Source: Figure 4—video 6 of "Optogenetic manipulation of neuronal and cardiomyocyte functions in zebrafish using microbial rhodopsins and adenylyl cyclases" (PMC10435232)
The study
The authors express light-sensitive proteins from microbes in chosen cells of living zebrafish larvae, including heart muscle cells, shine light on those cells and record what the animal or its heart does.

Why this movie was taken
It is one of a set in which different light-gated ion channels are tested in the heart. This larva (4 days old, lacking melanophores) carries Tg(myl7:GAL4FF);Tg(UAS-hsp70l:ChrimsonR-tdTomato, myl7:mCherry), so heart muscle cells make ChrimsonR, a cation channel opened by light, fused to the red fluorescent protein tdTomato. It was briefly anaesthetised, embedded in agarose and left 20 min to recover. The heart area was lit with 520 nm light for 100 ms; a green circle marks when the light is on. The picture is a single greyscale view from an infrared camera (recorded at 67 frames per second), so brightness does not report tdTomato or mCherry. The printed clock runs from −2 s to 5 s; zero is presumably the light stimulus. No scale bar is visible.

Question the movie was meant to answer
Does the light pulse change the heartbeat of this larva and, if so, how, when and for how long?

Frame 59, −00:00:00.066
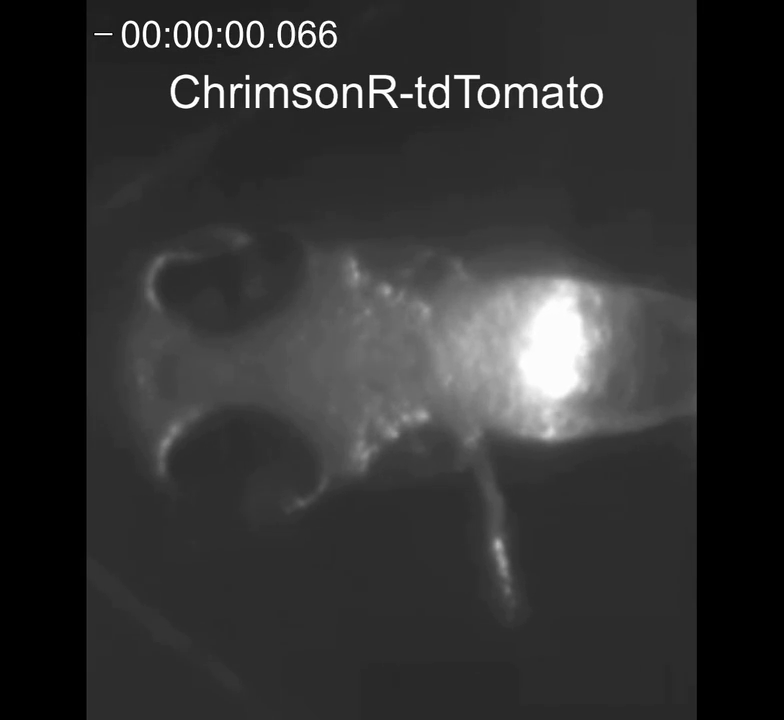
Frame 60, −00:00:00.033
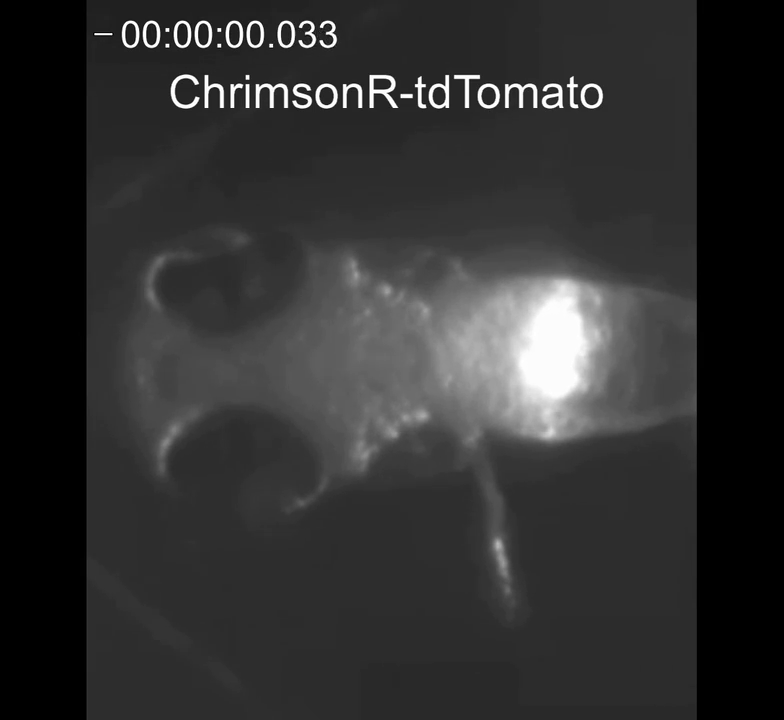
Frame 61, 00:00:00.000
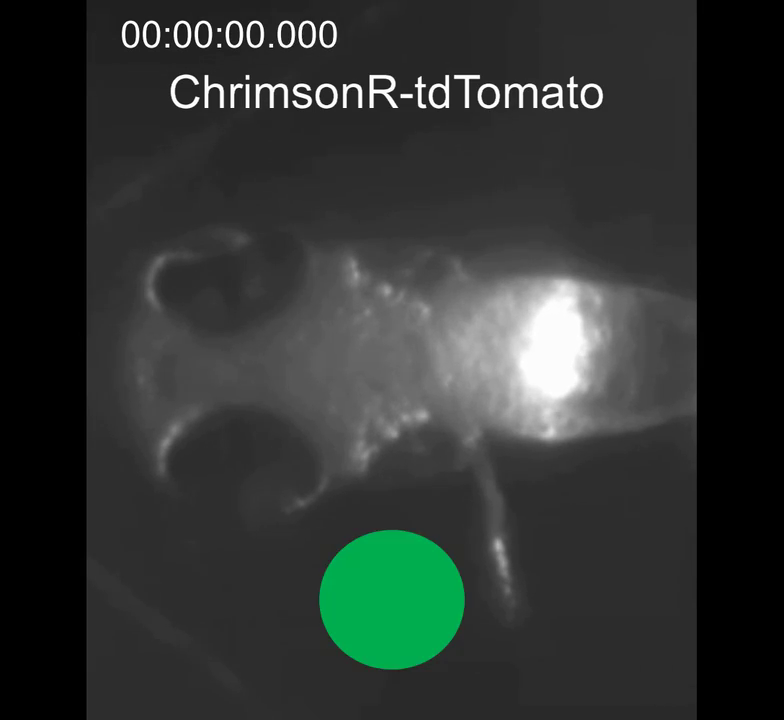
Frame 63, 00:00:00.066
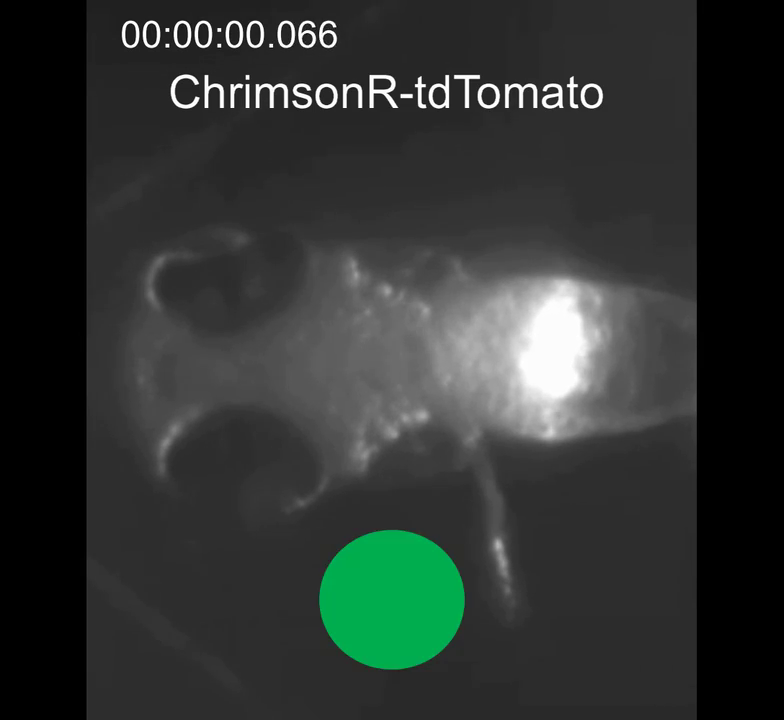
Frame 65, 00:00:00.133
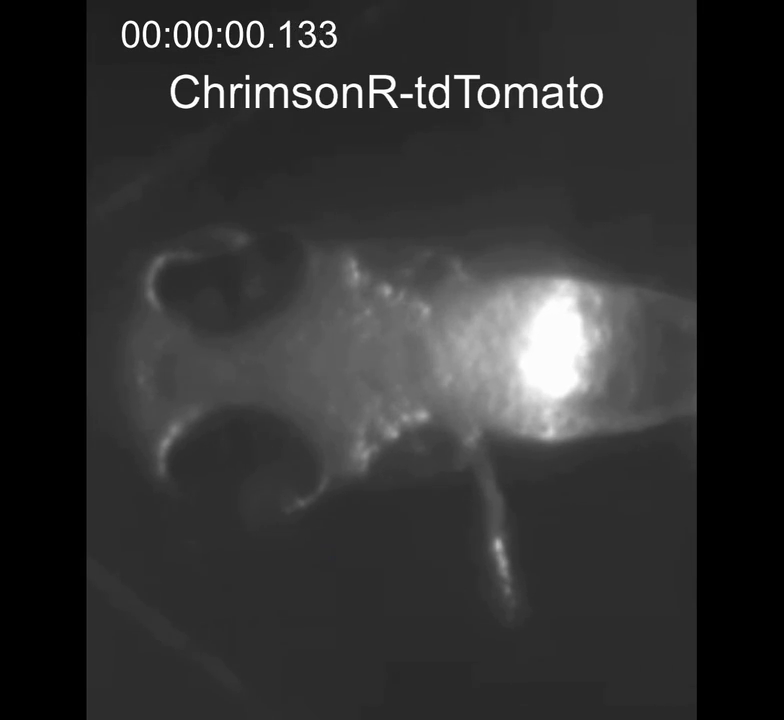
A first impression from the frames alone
A 100 ms pulse on a cation channel is followed by one lost beat, and the pause outlasts the light by about 0.45 s. Seen: the last beat before the light is near −0.05 s. The beat due near 0.24 s is absent and the next comes at 0.53–0.57 s. That interval of about 0.63 s compares with 0.27–0.33 s for every other interval in the movie. Known: ChrimsonR passes depolarising cation current and closes within tens of milliseconds of light-off. Inference: an excitatory channel is acting as a brief brake. The lasting part is probably a myocardial state, such as inactivated sodium and calcium channels, refractory muscle or a disturbed pacemaker, and not continued channel opening. A single trial without an opsin-negative control leaves chance and a direct light effect open.

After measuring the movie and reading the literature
Green light makes a fish heart skip once
A 0.1-second green flash on a larval fish heart carrying a light-opened excitatory channel leaves one double-length gap between full beats, an effect the source paper already reports; in this one trial a weak, mostly ineffective beat seems to occur inside the gap, close to when the missing beat was due.

What could not be tested comes first. There is one ChrimsonR heart trial, no opsin-negative movie and no voltage record. The mechanism is therefore inferred.

The skip is real in this trial. The heart beats every 0.292 s before the light. The last output before the light is at -0.055 s and the next clear one at 0.555 s. The rate then returns at once to 0.293 s. The other 20 of 21 intervals are 0.27-0.33 s. The file repeats every sixth frame, so timing is good to about 0.03-0.04 s. Each of five sibling movies, with five other light-gated channels, also shows a long gap after light, 0.57 to 1.53 s.

The statement that the due beat is absent needs correction. Around 0.20-0.27 s a weak beat-like movement appears. In hand-placed regions the chambers darken by an ordinary amount while outflow barely brightens, and none of 249 boxes elsewhere on the body dips as far. With pixels chosen automatically, the best match to a normal contraction in the pause is 0.51 at half strength; outflow is at 0.23 of normal strength, chambers at 0.61. This match is poorer than in all 22 full beats. Five other movies give no clear equivalent, though CrChR2 gives a hint (0.44). So the weak beat is likely at about even odds, not established. The heart then reaches a filled-looking plateau and the next beat is the largest.

That depolarising current acts as a short brake is likely and already reported. ChrimsonR stopped the heart in every trial at 0.5 mW/mm2 in four larvae, with latency 212 ms and resumption 319 ms. Non-expressing siblings of four other lines never stopped; ChrimsonR siblings are not plotted. The authors propose raised calcium or depolarisation block. Related depolarisation block is known for Chrimson in human heart tissue, and inhibition by depolarisation for GtACR1 in rabbit and zebrafish heart, both with longer light. The reader's candidates, inactivated sodium and calcium channels, refractory muscle or a disturbed pacemaker, are untested. Later beats run about 0.06 s late, which does not require a stopped pacemaker, but one trial cannot exclude a reset.

The finding is a sound description of an effect already in the source paper. What is left as new is a possible weak beat inside the pause, which needs chamber-resolved scoring of repeat trials at the original 67 frames per second.

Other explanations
1. Complete arrest, with pacemaker or muscle blocked by depolarisation. For: the authors offer depolarisation block; GtCCR4 is nearly flat through its pause; the movement here is weaker than every full beat. Against: beat-like movement near the due time, 0 of 249 body boxes comparable. About 0.3.
2. Atrium beats on time, ventricle drops one beat. For: near-double interval, outflow more reduced than chambers (gain 0.23 against 0.61). Against: a small outflow pulse of the normal pattern is present (0.64), the centre region also moved, and the chambers cannot be named with confidence. About 0.15.
3. Contraction evoked directly by light, then a pause. For: CrChR2 shows an early beat at 0.03 s. Against: here the movement comes 0.2 s or more after light onset, not early. About 0.1; a delayed evoked contraction is not excluded.
4. Direct light or heat effect. Against: siblings of the two other 520 nm lines (GtCCR4, GtACR1) were at 0%. No ChrimsonR sibling is plotted. About 0.03.
5. Spontaneous dropped beat. Against: no other gap in this movie and the paper's 100% rate. About 0.01.
6. Display or compression artefact. Gap: about 0.01, since three unrepeated-frame cation-channel movies show it too. Weak beat: about 0.15, as it is a few grey levels and the yolk control correlated 0.33 at the pulse against 0.11 on average.

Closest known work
Nearest: PMC10435232 (source, opened): the same movie and the same arrest by ChrimsonR, measured in four larvae. Left as new: only a possible weak beat inside the pause.
PMC10730631 (opened at passages): sustained red light on Chrimson in BiPOLES human engineered heart tissue depolarises it to about -14 mV and causes depolarisation block; sustained light stops contraction, short pulses pace. Differs in tissue and in much longer light.
PMC6304430 (opened at passages): GtACR1 depolarises rabbit myocytes and zebrafish hearts; sustained light inhibits, short pulses pace, and a small contraction occurs at light onset. It differs from the source paper's view that GtACR1 hyperpolarises. Different channel.
PMC10435233 (companion, opened at passages): arrest by Gi/o opsins at about 0.8-1 s latency; atrium-to-ventricle delay measured and unchanged. Different mechanism; shows the chamber measurement lacking here.
PMC6749684 (review, opened at passages): cites Arrenberg 2010 for light disruption of larval zebrafish beating. I did not read Arrenberg 2010.

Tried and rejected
Whole-heart mean brightness and frame-to-frame motion: too noisy to score beats. My first reading, a chamber contraction of ordinary size with no outflow, came from hand-placed regions; automatic pixels show chambers and outflow both weakened, outflow more, so I narrowed it. Yolk and eye controls: mean beat-template correlation 0.11 and -0.13, but yolk 0.33 at the pulse. Pixel clusters in GtCCR4, CrChR2 and CoChR: no clear partial beat; CrChR2 mask sparse. The sliding template in all five other movies: none clear; its automatic choice of beat phase is less sure in GtACR1 and KnChR. Three searches for zebrafish chamber-specific block or pauses after depolarising light found no closer match.

